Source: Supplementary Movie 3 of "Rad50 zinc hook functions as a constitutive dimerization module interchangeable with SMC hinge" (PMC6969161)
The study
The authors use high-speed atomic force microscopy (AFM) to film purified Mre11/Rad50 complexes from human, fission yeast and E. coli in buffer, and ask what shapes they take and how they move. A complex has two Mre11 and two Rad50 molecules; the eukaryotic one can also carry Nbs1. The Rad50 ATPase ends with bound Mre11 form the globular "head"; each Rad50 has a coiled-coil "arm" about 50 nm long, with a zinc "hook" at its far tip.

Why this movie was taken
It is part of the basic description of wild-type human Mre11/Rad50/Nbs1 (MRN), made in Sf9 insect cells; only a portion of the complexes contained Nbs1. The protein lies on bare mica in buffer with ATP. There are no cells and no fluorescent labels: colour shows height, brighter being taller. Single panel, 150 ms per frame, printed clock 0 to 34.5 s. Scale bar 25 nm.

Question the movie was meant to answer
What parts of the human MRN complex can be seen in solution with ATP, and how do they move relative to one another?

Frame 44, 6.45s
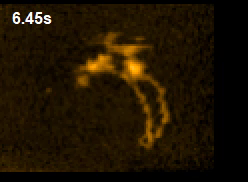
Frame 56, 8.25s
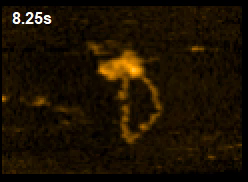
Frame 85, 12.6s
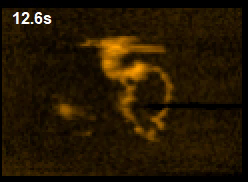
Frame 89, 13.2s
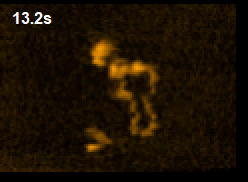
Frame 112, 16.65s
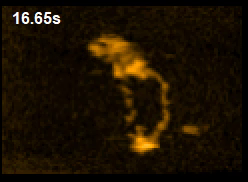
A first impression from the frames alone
A recurring knob sits at a similar level on one Rad50 arm. Seen: a local thickening lies on the left arm at about the same distance below the head at 8.25, 10.8, 13.2, 13.8 and 15.75 s. At 14.7 s it ends the visible arm across a gap from the head. The right arm shows no matching knob in these frames. Distances are by-eye estimates from the scale bar. Inference: it could be a bound protein or Mre11/Nbs1 segment, a locally unwound or looped coil, or a spot where the coil rises off the mica. Passing protein is less likely to return to the same level, but the frames are sampled. The notes treat the arm as uniform apart from its mid-length flexibility.

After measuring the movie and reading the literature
Temporary thickening at one spot on Rad50's arm
For about 2.7 seconds, one of the two long arms of a single DNA-repair protein complex carried a thickened spot about 12 nm from its head, which then faded; whether it was a fold, clinging material or a loosely held stretch of arm cannot be settled.

Rad50's two long coiled-coil arms join the head of the complex to the hook. The first reader saw a knob on the left arm, roughly 10-15 nm below the head, in several frames between 8.25 and 15.75 s, and read it as recurring at one level.

I viewed all frames and traced both arms in frames 54-113. The knob does not recur across that span: before frame 74 and after frame 99 the left arm is no knobbier than the right (8/20 against 8/20, and 6/14 against 8/14). What is there is one episode. From frame 82 to 99 (12.15-14.7 s) a peak sits 8-18 nm from the head in 18 of 18 frames, while the right arm never exceeds three in a row. A wide search along the arm still puts the strongest left peak there in 17/18 frames, against 9/18 on the right. A row-by-row brightness check finds the left arm taller than the right in 16/18, but taller than its own lower stretch in only 13/18.

That much is seen, on one arm of one molecule. The cause is not. I first favoured a kink in a flexible stretch of coil, because the left arm is short in these frames (about 38 nm against 43-48 nm elsewhere). Two further tests went against a sharp kink: the path bends no more at the knob than elsewhere (11 against 12 degrees), and within the episode knob size is unrelated to arm length (rho 0.00). A tight fold or loop hidden by smoothing remains possible and is narrowly the leading reading, at 35%.

A loosely held, fluctuating stretch is nearly as likely; this arm is often gapped or dim. Clinging material is the third option. The run starts at frame 82, when a particle's tail reaches the arm, and frames 82 and 84 have the top contact scores of 60. Yet earlier high scores started nothing, bright spots at 73-76 came first, and the knob stays after the particle moves away. Nothing identifies Nbs1.

No matching knob was seen by eye in Movies 1, 5 and 6, and no measurement there worked. The paper describes a mid-arm elbow and attributes it to flexibility and weak adsorption; elbow marks were removed from Fig. 1e in review. Supplementary Figs 1 and 2 mark no knob. Laminin-332 shows reversible coiled-coil kinking by the same method. What is left as new is a brief thickening nearer the head, seen once. Many Nbs1-containing and Nbs1-free complexes would be needed to learn more.

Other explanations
1. Mobile or lifted coil: a loosely held stretch seen broadened as it fluctuates or rises. About 30%. For: the left arm is often gapped or dim, beads appear on both arms, no bend is needed. Against: 18 consecutive frames at one level; knob 6.1 nm wide along the fast axis against about 4 nm for plain arm, not a long streak.
2. Clinging material from a passing or tethered particle, perhaps Nbs1. About 25%. For: the run begins at frame 82, when a particle's tail reaches this arm near this level; frames 82 and 84 had the two highest left-side contact scores of 60 frames (1.0 and 1.0; a check, image). Against: three earlier frames also scored above 0.7 (63, 66, 67) without starting a run; they were not each checked for a real tail. The particle is apart again in frames 88-95 while the knob stays. Bright spots at 73-76 came first. Identity untested.
3. Fixed structure or permanently bound subunit. About 5%. Against: left peak rates equal or fall below right outside the episode.
4. Tracing artefact or chance. About 5%. The run is far beyond shuffles, but frames are not independent in time, and it is a single event; the right arm is the matched control.

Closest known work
Nearest opened: PMC6969161 (source). Same protein, method and an elbow-like bend near mid-arm. Left as new: a 2.7 s thickening about 12 nm from the head, one event, without a measured bend.
PMC10888245 (opened): laminin-332 kinks reversibly at one hinge by high-speed AFM, with predicted partial unwinding. Same kind of local coil event; different protein, and a bend rather than a thickening.
PMC4785793 (opened): condensin coils change shape between 0.1 s frames and bend sharply; no fixed knob in passages read.
PMC12446458 and PMC9061753 (opened by keyword): human MRN cryo-EM and yeast Mre11-Rad50 oligomers; no such knob in passages read.
PMC4721967 (search abstract only): golgin GCC185 has a central bubble of local unwinding by AFM.
The source's reference 12 on Rad50 arm flexibility was not opened.

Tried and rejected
Corrections to my first version: traced frames are 141, not 219; the sharp-kink reading was lowered from about 50% to 35% after the bend and within-episode length tests came out against it.
Knob present throughout 54-113: rejected. Left height peak in the mean profile p=0.16; cross-section p=0.01 but at 8 nm, beside the head's falling signal; the right arm's significant maximum lies at 33 nm, towards the hook.
Total arm signal to tell fold from bound matter: left rose from 26-29 thousand (54-83) to 35 thousand (84-99) with right steady, which could be added matter or an arm better held on mica; does not discriminate.
Contact score: has apparent false positives at 63, 66 and 67.
Movie 5 trace: not usable. Late paths 192-231: uninspected, and there the left arm was thinner, 648 against 884, and height lower, 103 against 136. Frames 1-26 also have the left arm lower in height (138 against 164).
The 82-99 window was found in the data; the shuffle test over all 60 frames is the fairer one, but it ignores slow drift in shape.

